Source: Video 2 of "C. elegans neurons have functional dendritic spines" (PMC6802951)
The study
The authors use light and electron microscopy, live imaging and genetics to examine small protrusions, which they call spines, on the ventral processes of DD GABAergic motor neurons.

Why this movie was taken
It is part of the basic description of actin in these protrusions. DD neurons express LifeAct::GFP (flp-13 promoter), an actin marker, in an otherwise wild-type background. Worms were immobilised with levamisole/tricaine and imaged by spinning disk; z-stacks were taken every 3 min, then deconvolved and aligned. Methods say L4 and young adult worms; a related figure says L4. Colour is a rainbow scale of one channel: dim is cold (blue), bright is warm. Two panels are stacked, each with its own printed clock, 0 to 48 min; whether they are different animals is not stated. White arrows mark spines; yellow arrows carry printed labels, including a commissure in the lower panel. The caption mentions an asterisk on the DD cell body, but none is visible in the frames checked. Scale bar 5 µm.

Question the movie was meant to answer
How do LifeAct::GFP brightness and the outline of the process and its protrusions compare over time, if they differ at all?

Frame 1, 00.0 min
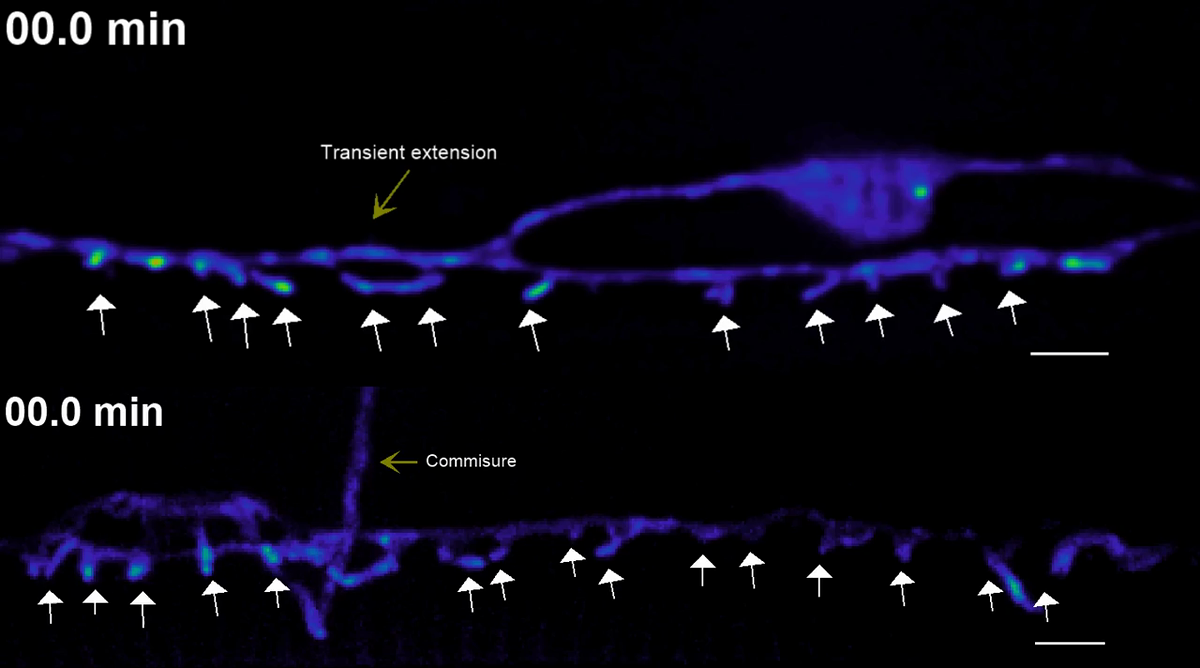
DD motor neurons are GABAergic cells of the ventral nerve cord. From other work, after larval remodelling their ventral process receives cholinergic input, while a commissure carries the signal to the dorsal side, where the neuron inhibits body muscle. The spines are short protrusions of that ventral process, and in related work they face cholinergic release sites. An actin network probably supports their shape, and its assembly and turnover could let them lengthen, shrink or persist. LifeAct::GFP binds filamentous actin, but some is also unbound, so brightness reflects actin enrichment together with probe level and local thickness. The movie can therefore test whether actin signal and outline change together or separately.

At the start, the neurons already bear many spines, mostly on one side of the process. Some are short stubs, others are slanted or appear forked. Actin is unevenly distributed: several spines carry concentrated LifeAct, often toward the tip, while neighbours are barely brighter than the shaft. The upper cell body has diffuse signal and one compact focus of unknown identity, so bright spots are not unique to spines. The lower panel includes the commissure. At the site labelled "Transient extension", no clear outgrowth rises from the process yet. One frame cannot show which spines are stable.

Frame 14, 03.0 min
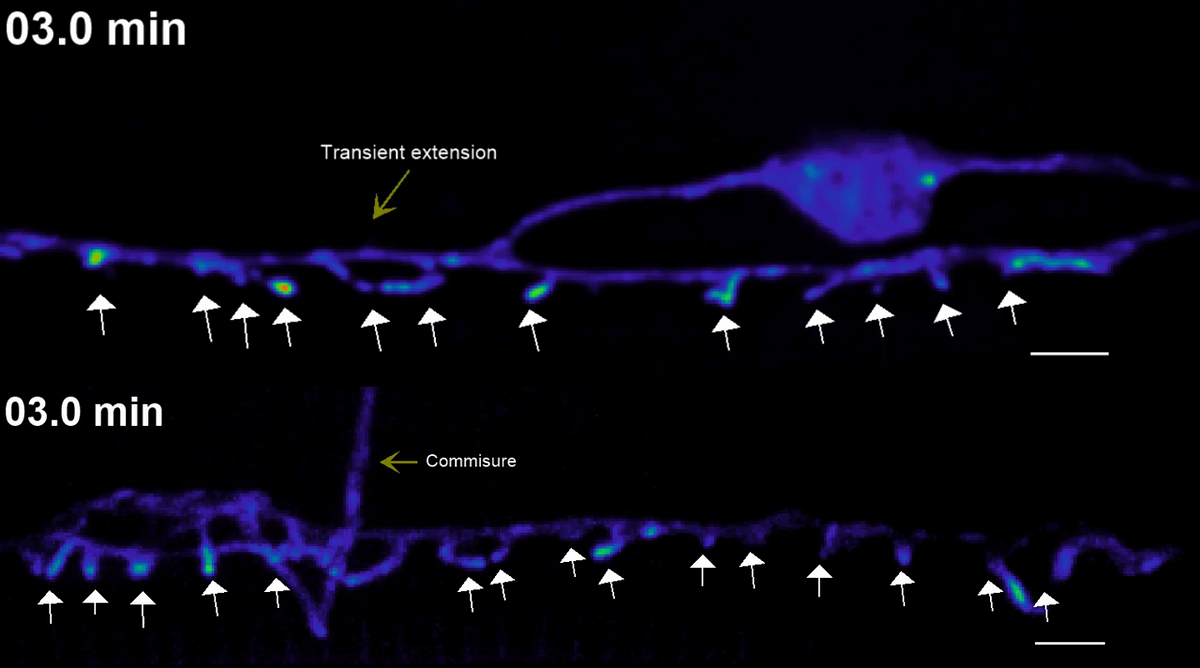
Within three minutes, the DD neurons redistribute actin among spines that mostly stay in place. The clearest case is the forked spine near the upper cell body: LifeAct rises along its stalk and foot while its shape barely changes, so actin signal can change without matching growth. Probably filaments assembled or were bundled there, although probe influx or a small focus shift could contribute.

Change is local and goes both ways. The two spines opposite the transient-extension site began as one continuous arch; a dim gap now opens between them, and the shaft above loses about half its LifeAct. Either two spines had touched or overlapped, or a thin link lost its actin. Two spines beyond the forked one, the neck fades and leaves an apparently isolated tip; a thin neck with little actin is likelier than severing. The next spine is brighter at its tip. On the shaft, a bright patch between the first two marked spines is lost. In the lower panel, some spines brighten while one beside the commissure dims, arguing against a uniform change in probe or illumination. The commissure stays dim apart from a weak focus, and no transient extension has emerged yet.

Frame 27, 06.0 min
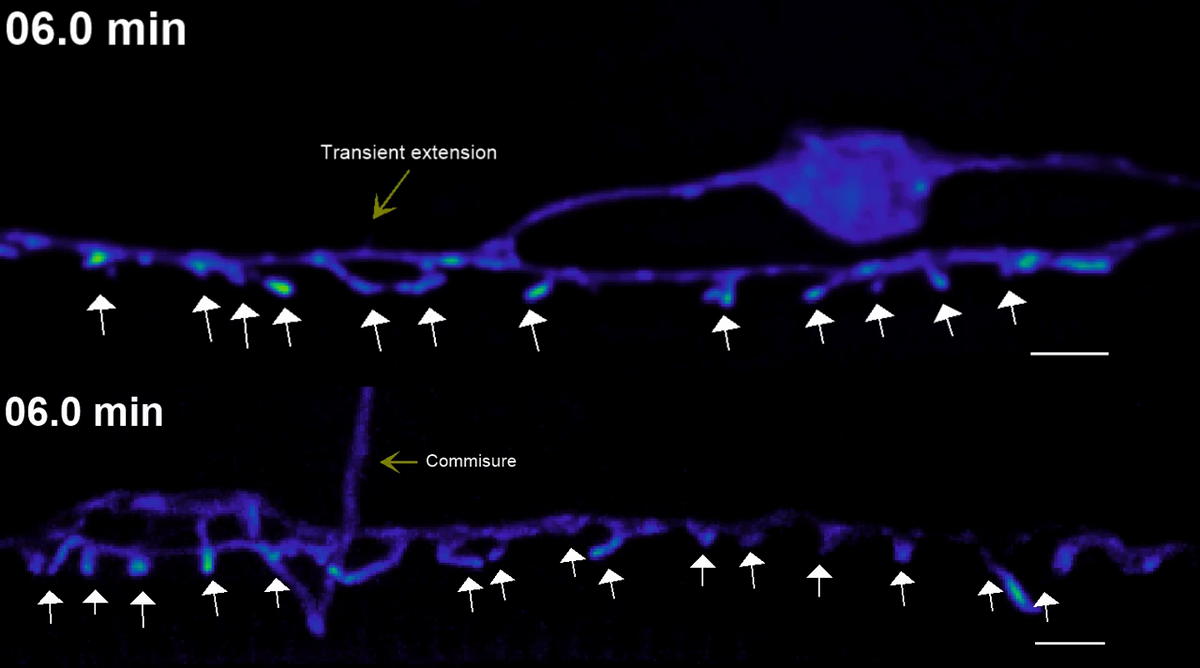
The actin rise in the forked spine beside the upper cell body is partly short-lived: by 6 min LifeAct along its stalk and foot has given back about half of its gain, leaving a small focus at their junction, while the fork keeps nearly the same outline. Some of its filaments probably disassembled or became less bundled, and the remaining cytoskeleton and membrane were enough to hold its shape over these minutes.

Its neighbour does the opposite, concentrating LifeAct at a slightly fuller tip. The next spine, which looked detached at 3 min, is again joined to the shaft by a faint neck, supporting a thin, actin-poor neck rather than severing. At the last marked site, a nearly continuous actin band resolves into separate patches.

Several of the brightest sites dim, including the cell-body focus and, in the lower neuron, a shaft patch, so bleaching or focus may contribute; the brightening tips show local redistribution too. No convincing transient extension has emerged; its site carries only a barely detectable nub.

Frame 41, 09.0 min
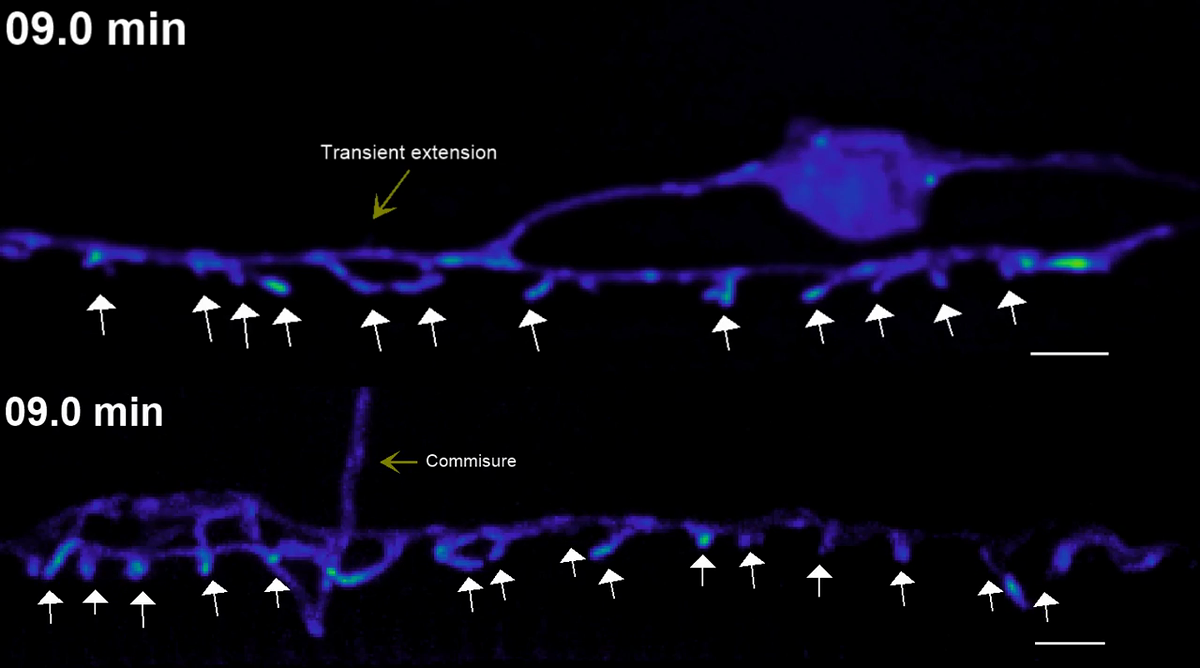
The DD neurons keep shifting actin between nearby sites while most spines hold their positions. In the upper neuron, LifeAct falls in the first marked spine and in several bright tips, yet the shaft just beyond the last marked spine gathers it into a strong, compact patch. Actin enrichment is therefore not exclusive to spines. The forked spine regains a little signal along its stalk without growing, consistent with repeated filament assembly and loss inside a persistent shape. Its second neighbour again joins the shaft by a visible neck, further evidence against severing.

In the lower neuron, the first marked spine, the loop beside the commissure and two spines beyond it brighten, while the fourth dims. These rises make bleaching alone an inadequate explanation. The long spine near the far end loses its hooked tip, and its inner stretch thins while the outer part stays bright. Here signal and visible outline decline together, through withdrawal of the tip, actin loss from a thin neck or tilting out of focus. No clear transient extension is present.

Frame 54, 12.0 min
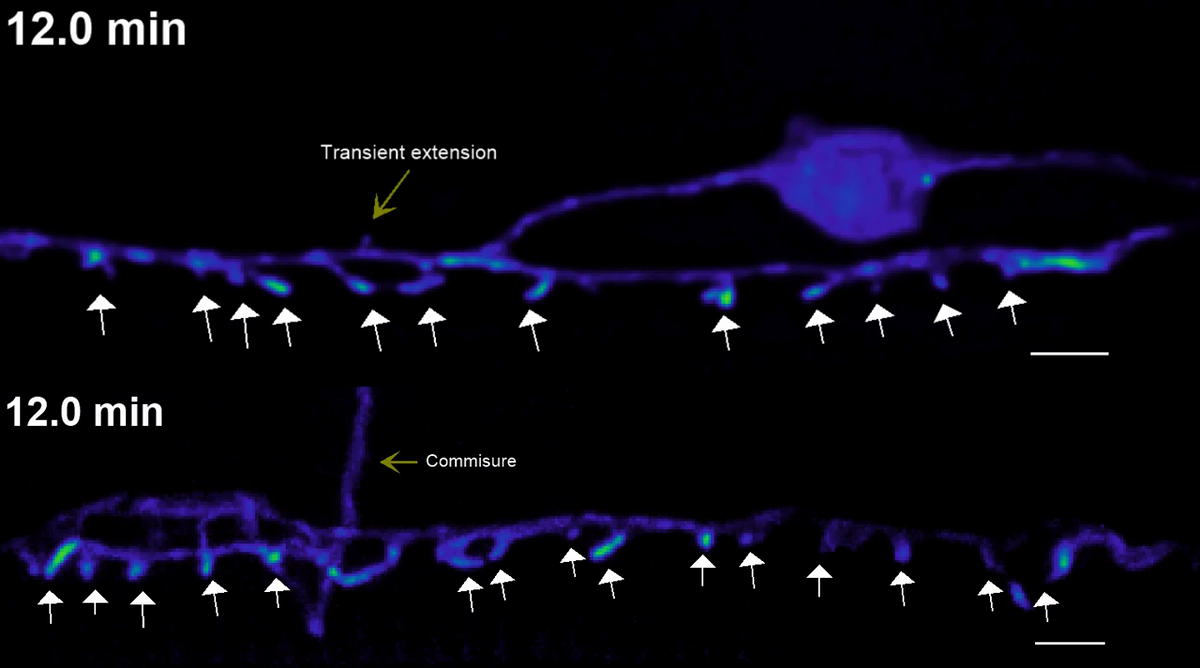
The upper DD neuron now sends out the labelled transient extension: a thin projection, roughly 1 µm long, rises from the process on the side opposite most spines, where only a barely detectable nub stood three minutes earlier. It is probably a filopodium-like protrusion pushed out by actin polymerisation. Its LifeAct stays faint, though, so new outline can appear without a bright actin patch; a very thin bundle would hold little probe.

The forked spine shows the converse. Its actin gathers into a compact focus at the foot while the stalk dims and the fork persists, suggesting local redistribution or renewed assembly at the foot. Two spines along, the neck fades again, leaving a faint tip, consistent with a thin, actin-poor neck. The shaft patch beyond the last marked spine spreads along the process.

In the lower neuron, the first marked spine and a slanted spine beyond the commissure brighten, while the commissural loop dims slightly. A thin strand that ran from beside the fifth spine to the tip of the protrusion below the commissure fades almost to nothing, through retraction, actin loss or focus. The long far spine dims further and appears in two pieces, but its tip stays put, so signal loss from a thin middle stretch is likelier than continuing retraction.

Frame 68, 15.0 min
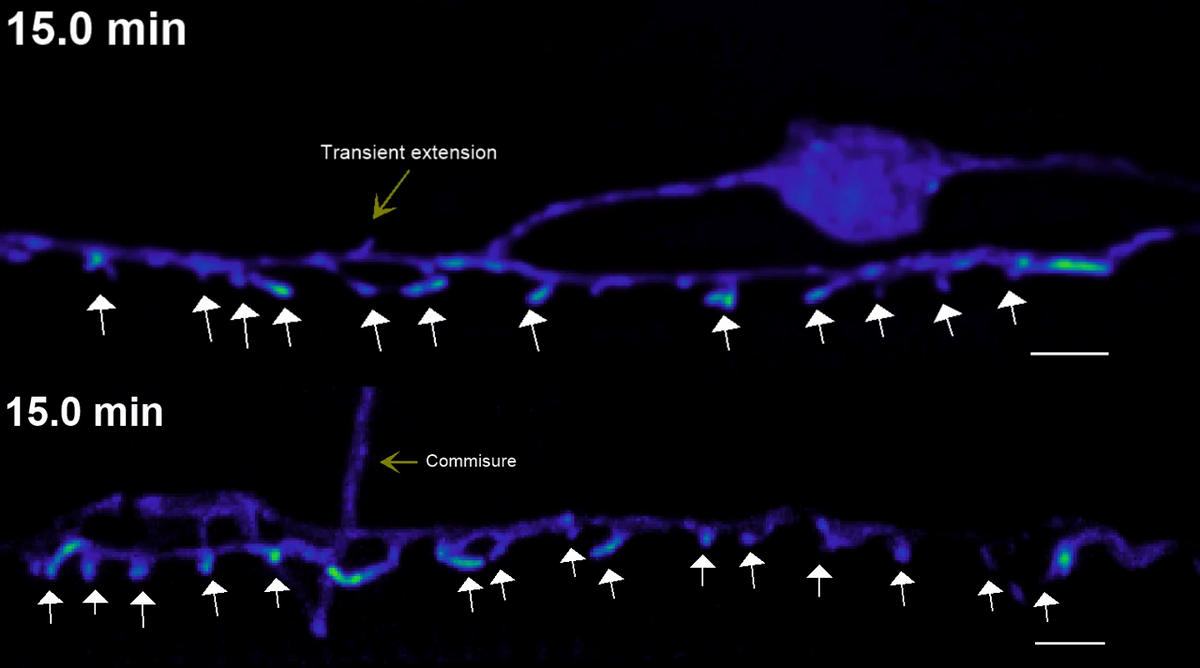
The DD neurons reshape the transient protrusion while actin shifts between neighbouring spines. In the upper neuron, the projection leans over at an almost unchanged height, with a clearer base on the shaft. It still carries little LifeAct, consistent with a thin, flexible filopodium-like bundle. Just below it, one slanted spine loses its bright tip while its neighbour gains signal along its length, and both largely keep their outlines apart from a faded neck. Filament assembly and loss probably differ between the two, although transfer of actin from one to the other cannot be shown. In the forked spine, the compact focus spreads along the foot, again without growth. Between it and the marked spine before it, an unmarked nub fills with LifeAct and stands out as a short stub.

In the lower neuron, the commissural loop brightens strongly and the spine pair beyond it gains signal, while the first marked spine and the slanted spine dim. The long far spine is now barely visible, though a dim outer piece remains within about 1 µm of its earlier tip. The adjoining shaft has faded too, so loss of actin, probe signal or focus explains this at least as well as retraction.

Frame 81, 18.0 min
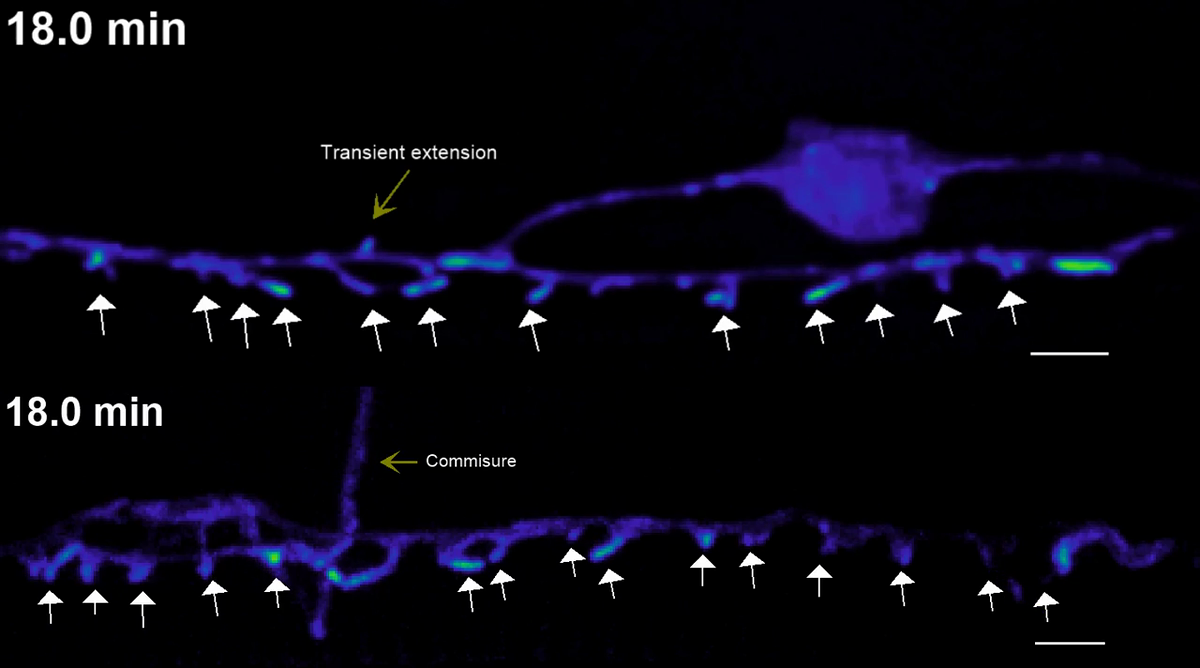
The DD neuron now loads actin into the transient extension after it has formed. The projection stands more upright and looks slightly thicker, and its LifeAct rises with little further lengthening, so outline came first and actin enrichment followed. Filaments probably accumulate or bundle inside an existing protrusion, although reorientation could also concentrate the signal.

Elsewhere in the upper neuron, the forked spine loses much of the signal in its foot but keeps its fork, while its neighbour brightens toward the tip. The shaft near the junction with the cell-body neurite also gains actin, and the patch beyond the last marked spine stays strong. Shaft and spines therefore both remodel their actin locally.

In the lower neuron, the first and fourth spines and the commissural loop dim with little change in outline. Such widespread loss may include bleaching or focus drift, but the fifth spine keeps its compact focus and the slanted spine beyond the commissure holds its signal, so the dimming is uneven.

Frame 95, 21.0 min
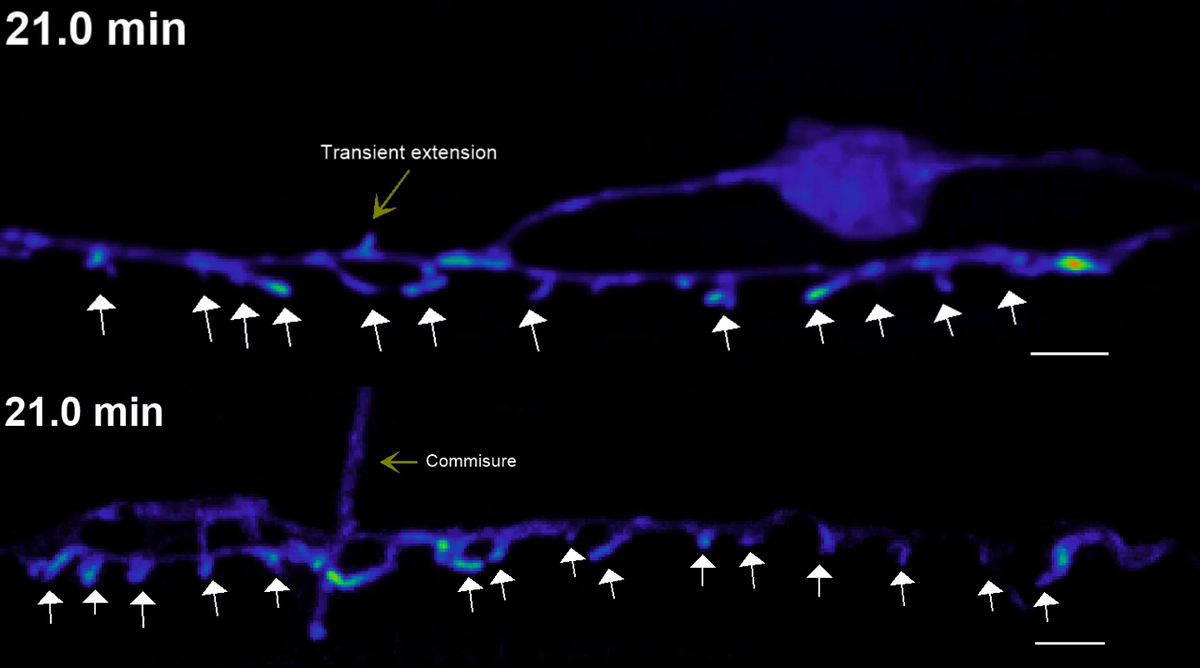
The DD neuron now spreads actin into the base of the transient extension. The projection is slightly taller, and LifeAct that sat mainly in its outer part at 18 min now reaches down to a broader junction with the shaft. Filaments probably assemble or bundle at its root as it lengthens a little, so signal and outline now rise together, after outline had come first.

Beyond the last marked spine, the long shaft patch condenses into a shorter, much brighter focus, suggesting local bundling or contraction of the actin there. Meanwhile, the spine just past the junction with the cell-body neurite loses its bright tip but keeps its shape.

In the lower neuron, the fifth spine loses most of its compact focus while the commissural loop brightens and the spine pair beyond it gains a focus near its base. At the far end, the curved process sends a tapered tail, roughly 1.5–2 µm long, toward the last marked site; outgrowth, or a thin tail returning into focus, could explain it. The long spine beside it remains a dim remnant.

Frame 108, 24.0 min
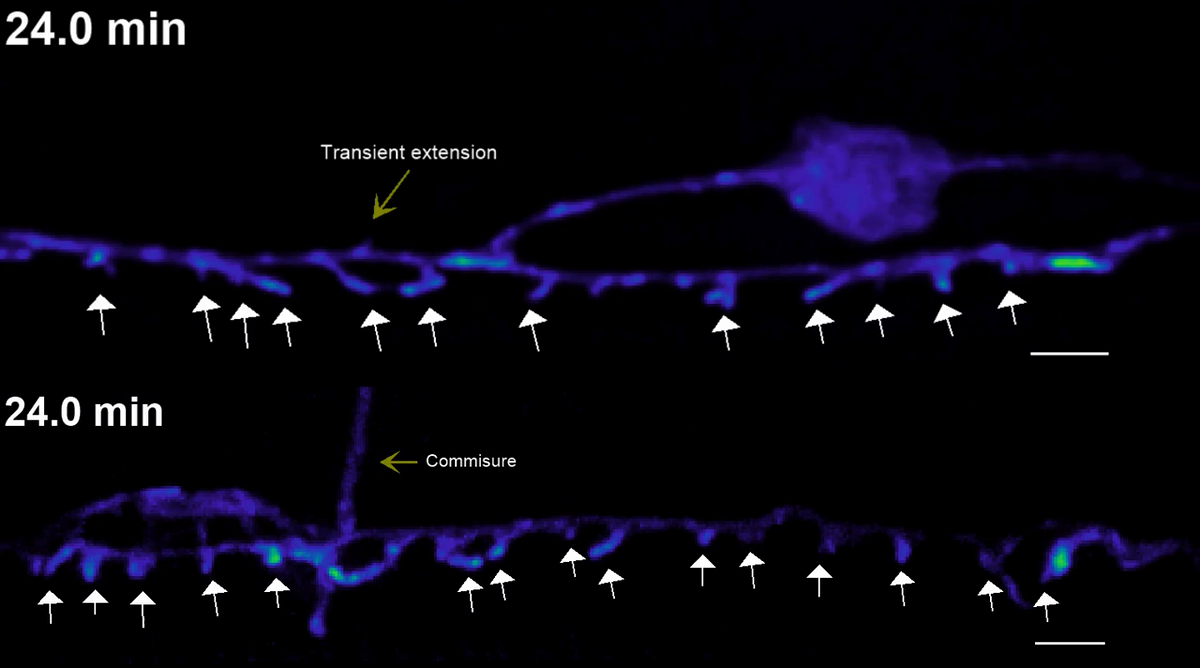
The DD neuron withdraws the transient extension: within three minutes the upper projection shrinks to a low bump, and the LifeAct at its broad base is lost too. The adjoining shaft and spines stay clear, so retraction is likelier than loss of focus. Its filaments probably disassembled or were pulled back into the shaft. The actin enrichment at 18–21 min therefore did not stabilise it, and outline and signal fell together.

Established spines behave differently. The slanted spine before the extension loses its bright tip, the forked spine its foot focus and the spine after it about a third of its peak, yet all keep their shapes. The second-to-last marked spine brightens and looks fuller, while the shaft patch beyond dims from its peak and spreads.

In the lower neuron, the fifth spine rebuilds its compact focus in place, while the commissural loop dims and the pair beyond it loses its base focus. Near the far end, the curved process draws in part of its tail. The long spine beside it reappears as a more continuous line, with its tip near its old position, through added actin or better focus more probably than full regrowth.

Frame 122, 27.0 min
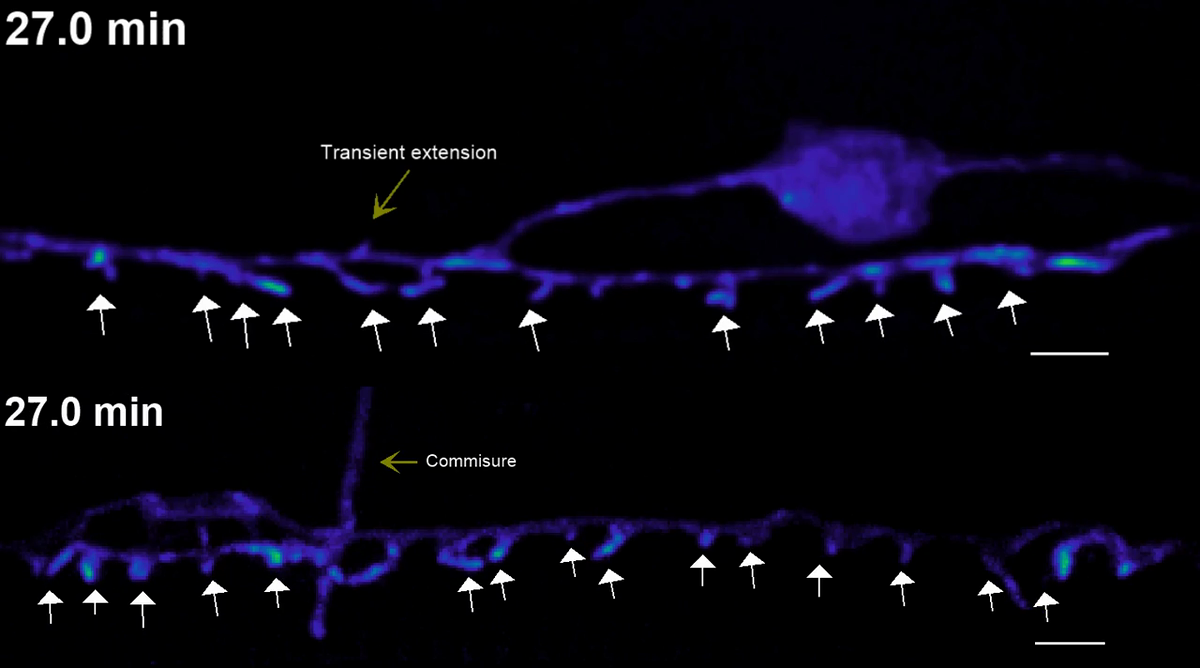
The DD neurons again rebuild actin inside spines that had lost it. In the upper neuron, the slanted spine before the transient extension regains a bright tip within an almost unchanged outline, and the first marked spine brightens at its base. Their shapes survived the low-actin phase, so filaments probably reassemble or rebundle on an existing scaffold. The stub two beyond the forked spine, hardly detectable since 18 min, shows a complete neck and tip again, so a spine can fade from view without being lost, unless it quickly regrew at the same spot. The transient extension remains a short bump, perhaps slightly more pointed, so its retraction has not clearly reversed.

LifeAct also rises along the shaft beside the last few marked spines while the neighbouring intense patch dims. Spreading of that actin or new assembly nearby could produce this pattern.

In the lower neuron, the commissural loop loses its strong focus but keeps its curve, while the second spine brightens and the fifth retains its focus. One spine toward the far end dims and looks smaller, leaving retraction or focus possible. Beyond it, the curved process gains a second focus as the rest of its tail fades, and the long spine beside it is traceable along its whole length.

